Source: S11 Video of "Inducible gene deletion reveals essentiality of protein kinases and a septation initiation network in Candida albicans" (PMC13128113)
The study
The authors remove individual protein kinases from the wild-type strain SC5314 background, by inducible gene deletion or by auxin-induced protein degradation, and film the cells to learn what each kinase does. One is the previously uncharacterized kinase encoded by orf19.3456. In the degradation experiments it carries a degron tag, so that the auxin analog 5-Ad-IAA triggers its removal.

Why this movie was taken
It is the control for the orf19.3456 degradation movie. The cells have an untagged kinase and are treated identically; for the matching stained samples the paper specifies heterozygous mutants with one untagged orf19.3456 allele, presumably the same strain here. YPD-grown cells were placed in a culture dish under a YPD agar pad with 1 µM 5-Ad-IAA at 30°C. Single panel, transmitted light (DIC), no fluorescent marker. One image every 5 min; the printed clock (hours:minutes) runs from 00:00 to 10:00. No scale bar.

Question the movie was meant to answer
How do cells with the untagged kinase grow, divide and look over time in the presence of the auxin analog?

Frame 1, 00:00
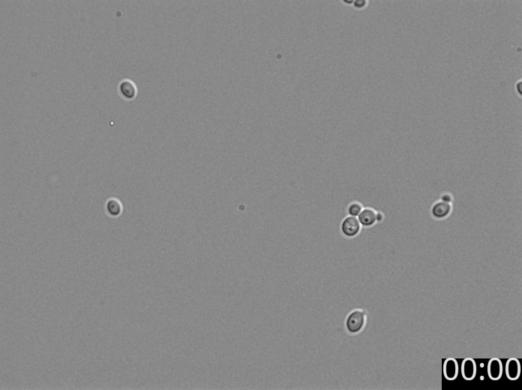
These are *Candida albicans* cells in the yeast form, each a walled cell that multiplies by budding. In work on this and other budding yeasts, a cell committing to division (Cdk1 with G1 cyclins) polarises actin and secretion to one cortical site, so new wall and membrane build a bud. The nucleus then divides across the bud neck, and a septum is laid down and cut to free the daughter. Protein kinases time and couple these steps. In the tagged strain, 5-Ad-IAA would bring the degron-bearing orf19.3456 kinase to a TIR1-type ubiquitin ligase for destruction. Here the kinase has no degron and should persist, so the movie tests whether the analog, the agar pad or imaging alone disturbs growth, division or shape.

At the start the population is sparse and asynchronous. Some oval cells are unbudded; one isolated cell and one member of a small cluster carry small buds, and a second isolated cell below the cluster shows a bud just emerging as a faint nub, so these had passed bud commitment before filming. The cluster's touching cells are probably recent relatives, although DIC cannot show whether they remain joined. The cells are round to oval with no filaments, as expected for YPD at 30°C without serum. Dark intracellular granules may be vacuolar inclusions or lipid droplets. Growth rate cannot yet be judged.

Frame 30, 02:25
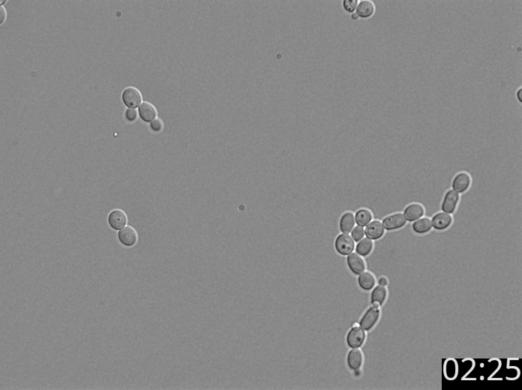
The cells have left their initial lag and are cycling quickly, so 5-Ad-IAA, the pad and illumination are not blocking bud emergence or growth. The lower cell of the right-hand group shows the rhythm: the bud that was a bare nub at the start buds in turn at about 01:15, its mother buds again at about 01:20–01:25, and the next buds emerge from 02:15. That is roughly 60–75 minutes per round. The two isolated left-hand cells budded only at about 01:00 and 01:20, which fits slower re-entry from G1. The three right-hand founder groups went from five cells, three of them with buds, to eighteen large bodies plus the new small buds, and their lineages now touch through growth.

The first daughters of the early budders are elongated, but later buds are rounder. This is probably a brief extension of polarised growth before expansion becomes isotropic, perhaps while adapting to fresh medium. Constrictions at every junction argue against hyphae. New buds often arise at daughters' distal ends, building chains, though DIC cannot show whether septa have been cut.

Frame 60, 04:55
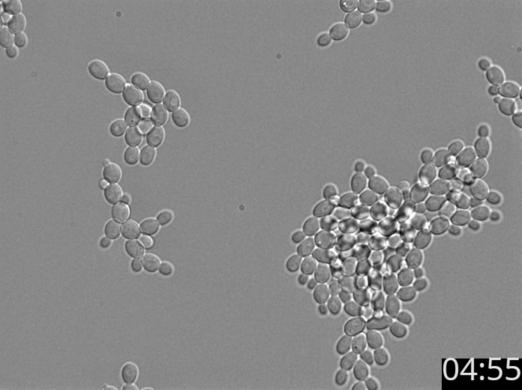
The lineages are in steady exponential growth, so the cell cycle, with the untagged kinase presumably intact, is tolerating nearly five hours of analog and imaging. In the lower left-hand microcolony, both cells bud at about 02:35, all four resulting bodies bud at about 03:30–03:45, and the eight bud between 04:25 and 04:50 to give about sixteen bodies now. That is a round every 60–70 minutes, matching the earlier estimate, with sister lineages already drifting apart by up to 25 minutes; the late-starting founder has caught up in pace.

The chains are filling in because many new buds arise on cell flanks near junctions, as well as at distal ends. Crowding begins early: a cell enclosed in the middle of the right-hand founder cluster goes bright and out of focus by about 02:45, bright polygons accumulate around it, and from about 04:00 overlap spreads through the colony centre. Cells hemmed in by neighbours are probably being pushed into a second layer under the pad, while the single-layered rim still buds freely. Some bright polygons are probably gaps or out-of-plane cells, so they do not indicate death.

New cells remain oval and no filaments form. An elongated cell persists at the colony's lower edge, consistent with the wall retaining an early daughter's shape.

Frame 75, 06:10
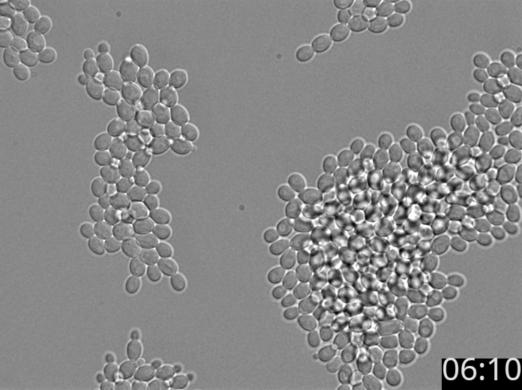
The cells are still growing exponentially, and the shape of each colony now reflects crowding more than any change in the cell cycle. The two left-hand lineages touched by about 05:10 and fused into one mostly single-layered sheet. Together they roughly doubled, from just over 30 bodies to about 65, so the untagged strain keeps close to its earlier pace after six hours of analog. The right-hand colony also merged: its upper arm met a flat colony growing in from beyond the field at about 05:40, and by 06:10 oval cells of both fill a broad junction. Many rim cells carry fresh small buds from about 05:35–05:45, and most of these are nearly full-sized by 06:10. The chain near the top still extends by distal budding.

In the right-hand colony, overlap spreads from the centre almost to the edge, leaving a free rim one to a few cells wide. Growth inside probably exceeds what the rim can relieve by moving outward, so cells are forced up beneath the pad. The more elongate left-hand sheet has more free edge and stays largely flat, which fits this mechanical explanation. Bright patches shift or disappear as cells repack, supporting gaps or tilted cells over death. Cells at the rim remain oval, without filaments.

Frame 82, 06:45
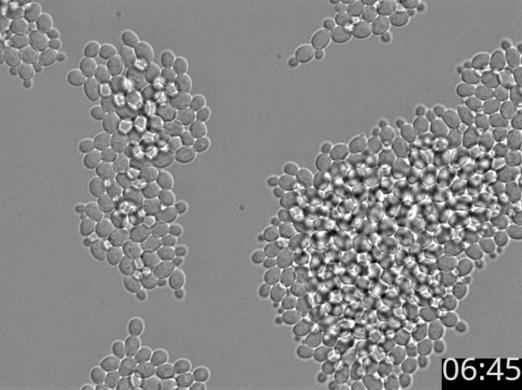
The left-hand sheet, largely flat until now, is starting to pile up as its cells keep dividing. Overlap appears around 06:20 in the middle of its broader upper half and widens by 06:45, while most of the narrower lower half stays flat, with smaller overlapped patches. This supports the crowding explanation: once enough cells surround the centre, lifting under the pad is probably easier than pushing neighbours outward. In the right-hand colony, layering also takes over much of the flat lower-right area.

Budding remains on schedule. Small buds dot the rims of the right-hand colony and lower left-hand sheet from about 06:35, roughly an hour after the 05:45 wave. The bottom colony is out of phase: its 06:10 buds have enlarged by 06:45, and few new ones are visible. The sheet's upper half also seems offset from its lower half, as expected if each lineage keeps its founder's timing. This points to lineage timing rather than a shared medium cue. Visible rim cells stay oval.

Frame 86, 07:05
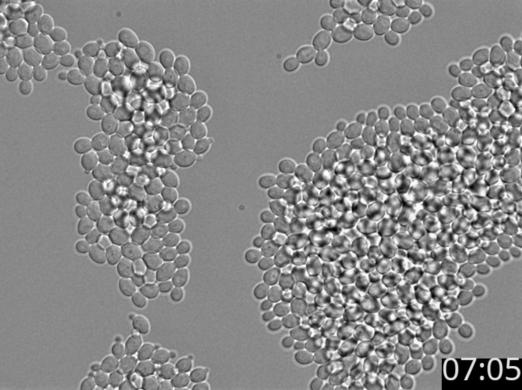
The lineages keep their separate budding schedules, which strengthens the idea that timing is inherited from each founder. The buds that appeared around 06:35 on the right-hand colony, the lower left-hand sheet and the top chain have swollen to sizeable round or oval bodies by 07:05. Meanwhile the bottom colony and the upper half of the sheet, offset from them, are starting tiny new buds at their edges. For the bottom colony this comes roughly an hour after its 06:10 buds, so more than seven hours of analog has not visibly slowed the cycle.

In the right-hand colony, layering has spread into the formerly flat upper-right arm and further toward the lower-right edge. A thin single-layered rim persists, probably because its outward-facing buds keep replacing cells overtaken by stacking. Overlap also widens in the left-hand sheet, whose upper corner now nearly meets the neighbouring colony. Cells in focus remain oval, without filaments; division inside the piles cannot be followed.

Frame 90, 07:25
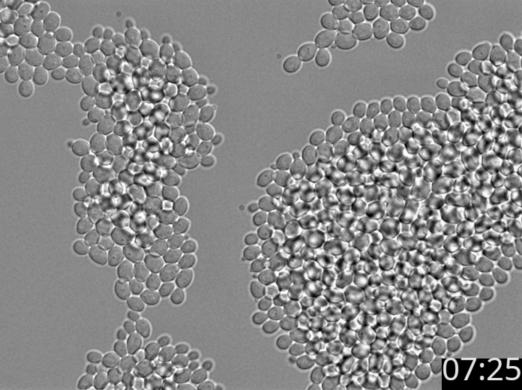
The lineages remain in exponential growth, each at a different point in its budding round. The left-hand sheet's upper half is in its budding phase: small buds now stud its top and flanks, where only a few tiny ones showed at 07:05. The lower half, from the earlier 06:35 wave, has mostly full-sized bodies and few fresh buds. The bottom colony's tiny buds have swollen considerably in these 20 minutes, as expected if wall synthesis is concentrated in the bud. A few small buds are also starting on the right-hand colony's rim, perhaps the leading edge of its next round.

Growth is also joining colonies. The sheet's upper corner now abuts its neighbour, and its lower tip touches the bottom colony's budding chain. Overlap widens in the sheet and appears inside the bottom colony, so even this smaller colony is beginning to lift under the pad. In-focus cells stay oval, still showing no visible harm from the analog.

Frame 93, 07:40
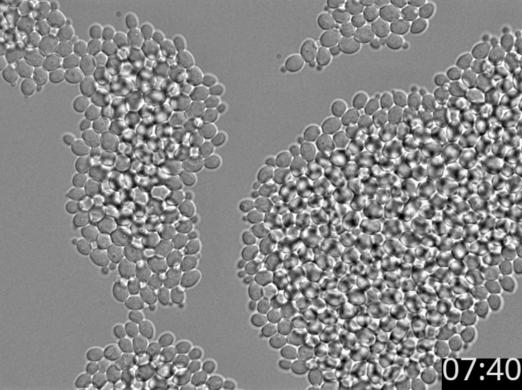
The right-hand colony, the lower half of the left-hand sheet and the top chain are starting their next budding round, about an hour after their 06:35 wave. A few buds on the right-hand rim at 07:25 are followed by many more along its left and upper edges by 07:35–07:40. Tiny buds also appear at the sheet's lower tip and on the top chain, including the distal end of its last cell. In these lineages, G1 exit and polarised secretion are probably still repeating on the same schedule, with no visible slowing by the analog.

The other lineages stay offset: buds on the sheet's upper half and bottom colony are mainly swelling. The right-hand colony's lower-right rim shows few new buds, so timing also varies within this merged colony.

Layering now appears in the upper-left colony and widens in the left-hand sheet, consistent with continued crowding. In-focus cells remain oval.

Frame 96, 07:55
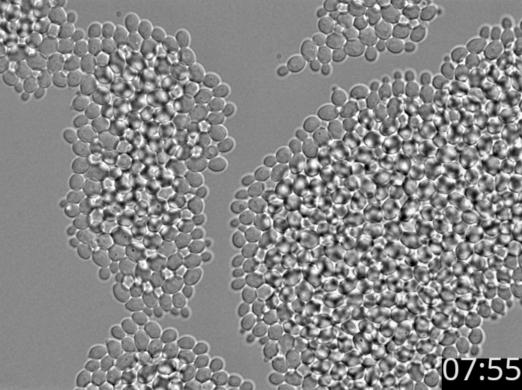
The colonies are closing on one another while the buds of the latest round expand. The gap below the top colony and the gap between the left-hand sheet and the right-hand colony each shrink from about two cell lengths to about one or less in 15 minutes. The facing rims advance roughly three times faster than the sheet's outer flank, which has no neighbour nearby. Growth alone should push all free edges, so the facing rims may also be drawn together, perhaps by capillary pull of the liquid under the pad.

On the right-hand colony's left and upper rim, the specks of 07:40 have become clear rounded buds, and the top chain's distal bud has grown several-fold. Such fast swelling is expected when most secretion and wall synthesis go into the bud while the mother barely enlarges. A few small buds now also appear on the lower-right rim, so that side is probably just later in its round. The sheet's upper half and the bottom colony are between waves, with mostly full-sized bodies and few new buds.

The sheet's lower tip now presses more broadly against the bottom colony, and bright patches in its previously flat lower half suggest cells are beginning to tilt or lift there. In the large colony, divisions cannot be traced. Rim cells remain oval, with no visible harm from the analog.

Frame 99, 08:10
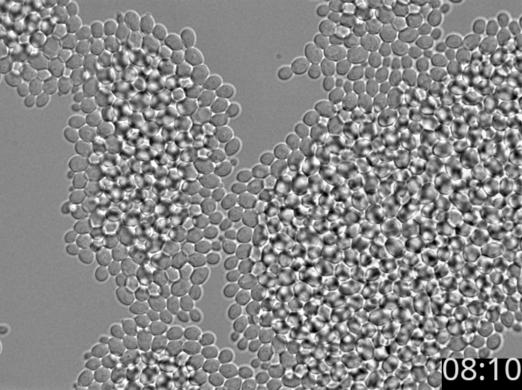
The colonies are meeting as their facing rims draw together faster than their other edges advance. By 08:00 the gap below the top colony is down to less than a cell length along most of its width, and by 08:05 it is closed. The flat cells now bridging it are mostly the right-hand colony's own rim cells and their swelling buds, which moved up by as much as about half a cell in five minutes. Several cells just inside that rim, tilted or overlapped at 08:00, lie flat by 08:05, so lifting is partly reversible. The top colony's distal chain hardly moves. The left-hand sheet and the right-hand colony also touch by 08:10, as does the bottom colony, although a tapering gap remains between them lower down.

The movement is local. The right-hand colony's centre and the sheet's outer flank are almost still, and the rims sped up over half an hour as the gaps thinned. That favours sliding driven partly by capillary pull between neighbours, added to growth, over a general release of pressure, but the frames do not report forces.

Buds from the 07:40 wave have mostly enlarged. In-focus cells stay oval, so this looks mechanical, not an effect of the analog.

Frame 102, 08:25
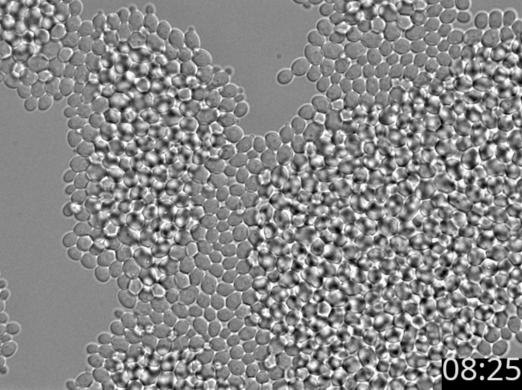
The colonies are now knitting into one sheet, with a seam of mostly flat, close-packed cells between the left-hand sheet and the large colony. Their contact, narrow at 08:10, extends upward by about two cell lengths. The tapering gap below it, up to about a cell wide, mostly closes between 08:10 and 08:15, as abruptly as the gap below the top colony did; a small hole remains beside the bottom colony at 08:20 and is gone by 08:25. The facing edges move together while the left-hand sheet's outer flank and the top chain stay nearly in place, so cells again probably slid into the gap. The open notch ends in a smooth curved edge. Together with fast motion only where edges face each other closely, this fits capillary pull between neighbours, though crowding pressure may add to it.

The sheet's upper half is starting its next round: one bud at its top by 08:15, several along the top and right edge by 08:25, about an hour after its 07:25 wave. Merging has therefore not reset lineage timing, and the cycle shows no visible slowing in the analog. In-focus cells remain oval, some slightly angular where packed, without filaments.

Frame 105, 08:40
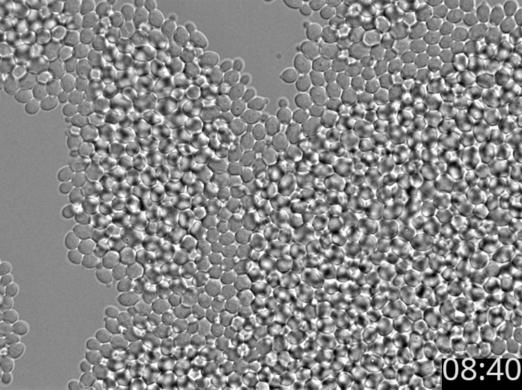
The cells keep dividing, and the merged colonies are now squeezing their shared seam instead of just filling it. The left-hand sheet's upper right flank moves toward the large colony by about one cell diameter in 15 minutes, and the notch zips upward by about two cells. This slower advance could come from many cells growing together behind the edge, although sliding or capillary pull may still help. Overlap spreads into that flank and into the flat neck lower in the sheet, leaving a narrower flat seam between two piled regions. This suggests that the space gained by merging is used up quickly and cells lift again.

The sheet's upper-half buds, several of them just starting at 08:25, have enlarged, and more small ones line its right flank. A few new buds also appear at the notch and on the top colony's edge, perhaps opening the next round about an hour after 07:40. Cells in focus remain oval and unfilamented, with no visible slowing after more than eight hours in analog.

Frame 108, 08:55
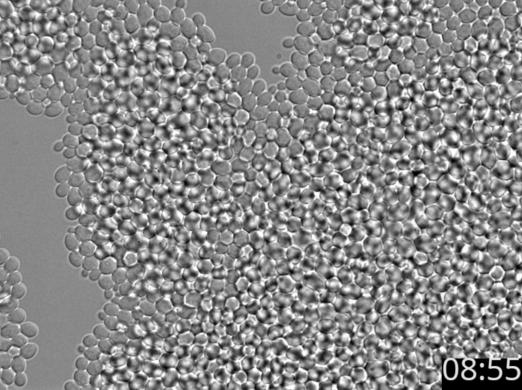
The merged colonies are now sending more of their growth upward. The flat seam between the left-hand sheet and the large colony narrows by 08:45, breaks into patches by 08:50 and is mostly overlapped by 08:55, while the flat area below the top colony also shrinks. One doubling per hour would add nearly 20% more cell material in 15 minutes. Seam cells are squeezed from both sides with no free edge, so they probably tilt or are pushed under the pad. The notch still zips up by only a cell or two and the sheet's outer flank barely moves.

Budding continues where cells can be followed. The upper-half buds along the notch have swollen to nearly full size. Tiny new buds now appear on the sheet's lower outer flank, the bottom colony and the notch-facing edge of the top colony. In the sheet's lower half and the top colony, this fits the round expected about an hour after 07:40. Rim cells remain oval and unfilamented, with no visible slowing in the analog; division inside the piles cannot be judged.

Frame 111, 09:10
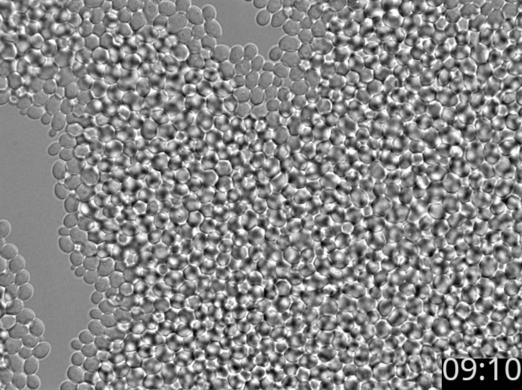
The merged colonies have used up almost all of their shared flat space, so growth from inside now goes mostly upward. The last flat patches along the left-hand seam become overlapped by 09:10, as do most of those in the top colony. This supports squeezing from both sides, although divisions inside the piles still cannot be followed.

A flat wedge survives only below the notch, where cells still have a free edge. The base of the notch fills by about one and a half to two cell diameters, most of it between 08:55 and 09:00 and slowing by 09:10, as the top colony's edge cells approach the sheet and the V becomes a blunt base. The narrow tip fills first and the wider part lags, which again suggests that closely facing cells slide together in addition to growing.

The tiny buds of 08:55 on the sheet's lower outer flank and the notch-facing edge have swollen clearly, so bud expansion is on pace. A separate colony at the left edge also advances toward the sheet by roughly a cell diameter. Rim cells stay oval and unfilamented after nine hours in the analog.

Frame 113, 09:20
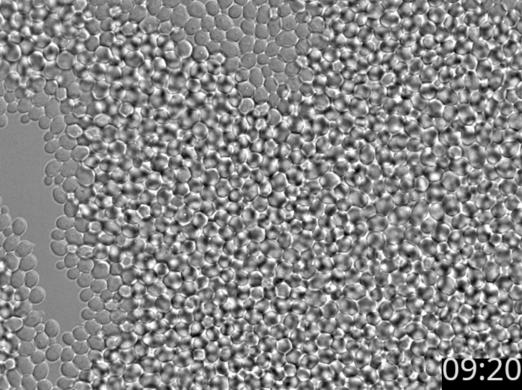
The colonies close the notch within the field and link the separate left-edge colony to the sheet. The notch only narrows by 09:15, to little more than a cell length at the top of the field, but by 09:20 its sides have met and flat, close-packed cells fill it. Near the bottom of the field, the left-edge colony and the sheet's lower flank also meet between 09:15 and 09:20, that flank moving by up to about a cell diameter.

Five minutes of hourly budding cannot move the edges so far, so neighbours probably slid in. Along the gap beside the left-edge colony, the narrower lower stretches close by half a cell length or more in these five minutes, while most of the wider upper stretch barely changes. Dependence on the local gap width favours capillary pull between nearby edges; a shared trigger, such as pad settling, could still contribute. Overlap soon reaches the filled wedge's lower end, probably as crowding resumes.

At least one tiny new bud appears on the sheet's upper outer flank, about when its next round is due, though too few are visible to call a wave. Visible edge and flat cells stay oval or slightly angular, without filaments, still showing no obvious harm from the analog.

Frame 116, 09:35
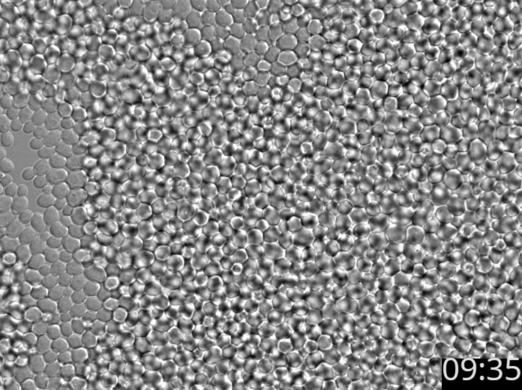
The cells are using up their last visible open space as the left-edge colony and the sheet close the gap between them, again mainly by sliding. By 09:25 their facing edges have met partway up, across a gap that was about one cell length wide at 09:20, pinching off a small hole that flat cells fill by 09:30. The wider upper gap, about two cell lengths at 09:25, keeps closing as fast: it narrows to little more than one by 09:30, and most of it is sealed by 09:35, leaving a small remnant. The edges advance roughly a third of a cell length every five minutes, several times faster than the sheet's flank moved before the left-edge colony came near. Hourly budding alone would not speed up as the gap thins, so capillary pull between the approaching edges is likely to help, with crowding pressure behind it.

The newly joined band stays single-layered, whereas overlap climbs into the wedge filled at 09:20. Cells there no longer have a free edge in view and are probably being squeezed upward.

A few small buds on the sheet's edge beside the gap have enlarged, so growth continues, though too few remain visible to time the round. Cells in the flat band are oval or slightly angular and unfilamented, with no visible harm from the analog. In the piles, cells repack but divisions cannot be followed.

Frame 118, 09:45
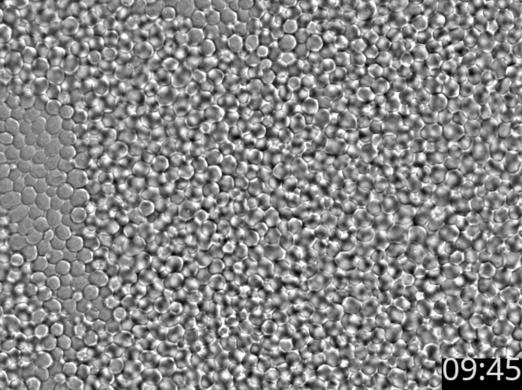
The cells have closed the last visible gap, so within this field growth has almost nowhere left to go but upward. The remnant beside the left-edge colony is reduced to a tiny slit by 09:40 and sealed by 09:45 with flat, close-packed cells, again too fast for hourly budding alone and so probably mostly sliding.

Layering then advances quickly. Between 09:40 and 09:45, overlap takes most of the wedge at the top and breaks up the lower end of the flat band, while the newly sealed upper part of the band stays single-layered. Loss of the last free edge, together with squeezing from piles on both sides, would explain why cells buckle up under the pad here. A slight focus change may exaggerate the contrast, but not the loss of flat cells.

One or two small bud-like bodies sit among the flat cells, too few to time a round. These cells remain oval to angular, without filaments or obvious damage in the analog; division rate in the piles cannot be judged.

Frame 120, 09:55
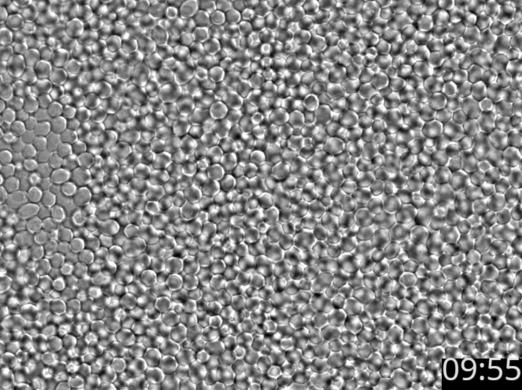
The last flat cells are being forced upward now that no free edge remains in view. The flat band beside the left-edge colony loses several cell diameters from its lower end, and the wedge at the top shrinks by 09:50 to a few flat cells by 09:55. Its side boundary barely moves, so the cells appear to be lifting where they are instead of sliding into new space.

Layering also starts inside the band. At 09:45 its upper part was an even sheet, but by 09:55 single cells with bright, rounded outlines stand among flat neighbours. They are probably tilting or popping up one at a time under compression; a focus change should have altered their neighbours too. A few small bodies among them could be buds or the tops of lifted cells.

In the piles, cells shift only slightly and divisions cannot be followed. Cells still in focus are oval to angular, including one elongated oval, with no filaments or obvious damage. The continued crowding fits ongoing growth after nearly ten hours in the analog, but gives no division rate.

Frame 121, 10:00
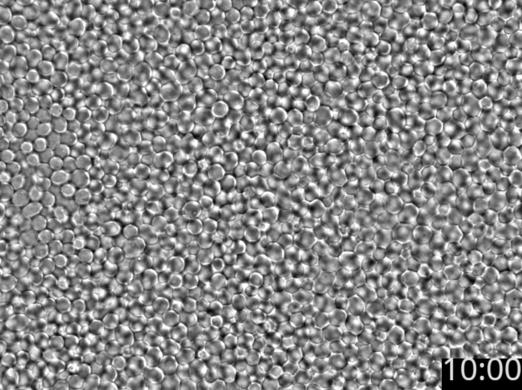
The flat cells beside the left-edge colony are still giving way to a layered arrangement as the movie ends. Many that had thin, flat outlines at 09:55 now have bright, rounded ones, and little smooth area remains between them. Most keep their positions, so they are probably tilting or lifting in place. Because outlines also sharpen in parts of the pile, a small focus shift may exaggerate this. A distinct round cell in the upper part of the pile barely moves, so the pile shows only local repacking, with no further sideways release, and its divisions still cannot be followed.

Over ten hours, these cells remained budding yeast, with rounds of roughly an hour while budding could be timed and no sustained filaments or obvious death. The analog, pad and imaging therefore do not visibly block growth. A strong defect in the tagged strain could then reasonably be attributed to kinase loss, although this movie measures neither kinase level nor growth rate within the piles.

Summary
*Candida albicans* yeast cells multiply by budding: polarised secretion builds a bud, which expands and buds in turn. At 00:00 the field holds a few round to oval cells, three of the right-hand ones already budded; the two isolated left-hand cells first bud at about 01:00 and 01:20. Each lineage then repeats budding roughly every 60–70 minutes. The first daughters are elongated and later ones oval. Crowding lifts an enclosed cell in the right-hand cluster by about 02:45, and from about 04:00 a second layer spreads through the largest colony, while its flat rim keeps budding. Neighbouring lineages stay out of phase, with waves near 06:35 and 07:40 in some and near 07:05–07:25 in others. Facing colony edges speed up as they near each other: the main colonies join between 08:00 and 08:25, and the remaining gaps close by 09:45. With no free edge left in view, the last flat cells tilt or lift, and by 10:00 the field is almost entirely layered.

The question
The movie answers this clearly for edge growth and shape, and partly for division. With 5-Ad-IAA present, cells bud about hourly (00:00–02:20, 02:35–04:50, then rim waves at about 05:40, 06:35, 07:40 and, on the left-hand sheet, 08:45), remain oval budding yeast without sustained filaments, and show no obvious death. The analog, pad and imaging therefore do not visibly block growth. Between 02:30 and 05:00 the covered area doubles in about 76 minutes, close to about 78 in the study's wild-type movie (S1) and about 73 in another auxin-treated control (S9). Area understates division once cells overlap, and these are single fields of different strains, so a mild effect cannot be excluded. DIC shows neither nuclei nor septum cutting, so mitosis and cell separation are inferred. After about 09:00 too few free edges remain to time budding. Kinase level and the tagged strain are not shown.

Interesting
1. Lineages keep separate budding phases for hours, even after merging (06:35–08:25). Each probably inherits its founder's timing with little cell-to-cell variation, and neighbours do not reset it. I am fairly confident of the offset, less so of the cause. Test: track lineages with a septin or nuclear marker and compare founders synchronised before plating.

2. Facing colony edges accelerate as the gap between them thins (07:40–08:15, 09:05–09:35), while outer edges with no near neighbour creep on. This suggests sliding helped by capillary pull under the pad, added to growth and crowding pressure. I am confident of the acceleration, unsure of the force. Test: vary agar stiffness and pad wetness, with beads to track pad and fluid movement.

3. The first daughters are elongated and later ones rounder (by 02:25). Leaving lag may prolong polarised bud growth, or the pre-culture state may matter. I have moderate confidence, from few founders. Test: compare stationary and log-phase inocula, with and without analog, using actin or polarity markers.

